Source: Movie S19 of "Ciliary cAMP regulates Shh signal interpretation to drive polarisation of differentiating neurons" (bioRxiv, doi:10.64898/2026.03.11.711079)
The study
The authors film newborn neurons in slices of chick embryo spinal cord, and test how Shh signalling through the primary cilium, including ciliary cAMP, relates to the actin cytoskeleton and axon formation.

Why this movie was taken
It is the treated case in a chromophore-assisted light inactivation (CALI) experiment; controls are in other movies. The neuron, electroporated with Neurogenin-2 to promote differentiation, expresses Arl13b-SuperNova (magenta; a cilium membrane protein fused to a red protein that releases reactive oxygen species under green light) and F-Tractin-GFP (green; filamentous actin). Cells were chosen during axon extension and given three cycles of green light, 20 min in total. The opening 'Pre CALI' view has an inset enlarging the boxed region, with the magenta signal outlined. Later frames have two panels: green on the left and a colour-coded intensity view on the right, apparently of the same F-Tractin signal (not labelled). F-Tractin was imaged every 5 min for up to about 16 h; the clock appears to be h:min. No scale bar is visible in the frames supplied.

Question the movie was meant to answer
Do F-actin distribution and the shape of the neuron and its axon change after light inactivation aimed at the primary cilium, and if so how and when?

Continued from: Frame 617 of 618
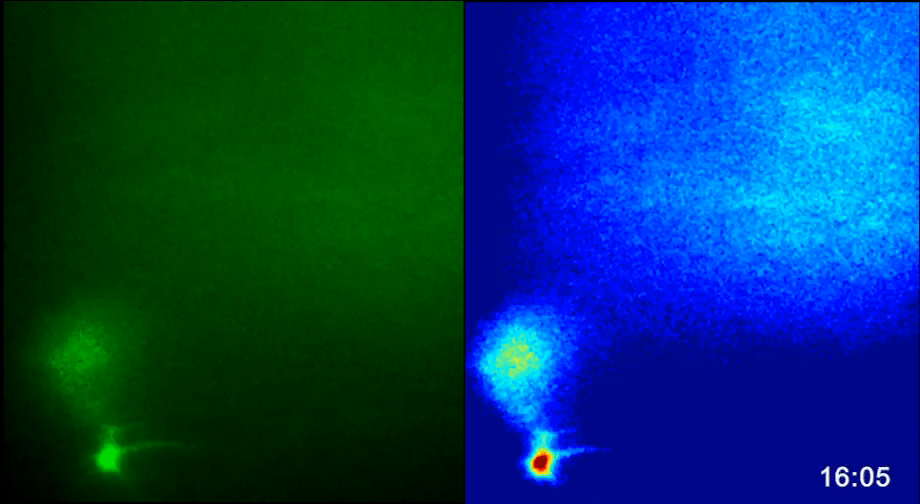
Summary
A newborn neuron extends its axon by assembling F-actin at the growth cone and stabilising some of the resulting protrusions. Its cilium, probably the Arl13b-labelled structure on the soma, is far from that machinery and would have to influence it through signals. The axon and splayed growth cone survived the light treatment, while the ciliary SuperNova signal disappeared. Within about 30 min of imaging the growth cone narrowed onto its leading protrusion, with little net gain in reach. Between 1:45 and 4:00 the tip drew back by about a sixth, then held its distance until about 11:00. F-actin repeatedly formed fans, bands and spots at the tip (3:30–4:50, 5:30–6:05, 7:50–9:00, 10:45), none giving lasting advance; later bursts were dim. From 11:00 to 11:50 soma and tip came closer by roughly a sixth, and more slowly to 15:10, apparently because the soma moved toward a tip that did not draw back relative to the tissue. A compact F-actin spot arose on the shaft at 15:05 and by 16:05 was a bulb, only about a third as far from the soma as the tip at 1:45. Contraction and axonal tension probably explain this, although focus and the field edge may hide a distal remnant.

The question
Yes for change, only partly for cause. The splayed growth cone (frame 1) became a slim tip with a compact F-actin spot by 1:45 (frame 187); the distal axon was faint at 9:50 (frame 429); the soma was pointed and the tip weak at 12:10 (frame 499); F-actin ended in a bulb on a short visible axon (frame 617). Narrowing and the first pullback are not distinctive: the untreated control (Movie S17) also dimmed at its tip and lost about a fifth of its tip-to-soma distance, but by 4:10 it had grown about a fifth beyond its start. The light-only control without SuperNova (Movie S18) kept its axon and a remodelling growth cone to 8:15, although its sideways-growing end drew back after about 6:35. The treated neuron differs in never resuming net advance. That supports an effect needing both SuperNova and light, as in earlier work where 10 of 14 treated axons collapsed and most controls grew (PMC7252506). One cell per condition cannot prove it, and neither control lasts long enough to match the shortening after 11:00, where declining health, phototoxicity and focus remain possible. Loss of SuperNova signal does not itself measure ciliary damage; the earlier study measured a 60% drop in Arl13b (PMC7252506).

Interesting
1. The growth cone keeps assembling F-actin without advancing, and its bright bursts end at about 11:00, as shortening begins. Assembly may be uncoupled from adhesion or microtubule entry. I am fairly sure of the pattern, unsure of the cause, since focus affects late brightness. Image F-actin with EB3 and an adhesion marker, in focus-corrected stacks, with and without CALI, for 16 h.

2. The soma, not the tip, seems to do most of the moving after 11:00: it travels outward about twice as far as the hazy tissue. Axonal tension may be pulling it toward an anchored tip, so the early part may be soma translocation rather than axon retraction. I am moderately sure, because the tissue reference is out of focus. Track nucleus, centrosome and fixed landmarks in three dimensions, and cut the axon to see whether the soma recoils.

3. The final bulb begins as a shaft spot at 15:05, while axon is still visible beyond it, and distal F-actin then closes in on it. Contraction may gather existing filaments, or new ones may form there. The order is clear; the mechanism, and whether the bulb is the true axon end, are not. Track myosin II and a membrane marker, and inhibit myosin before 15:00.

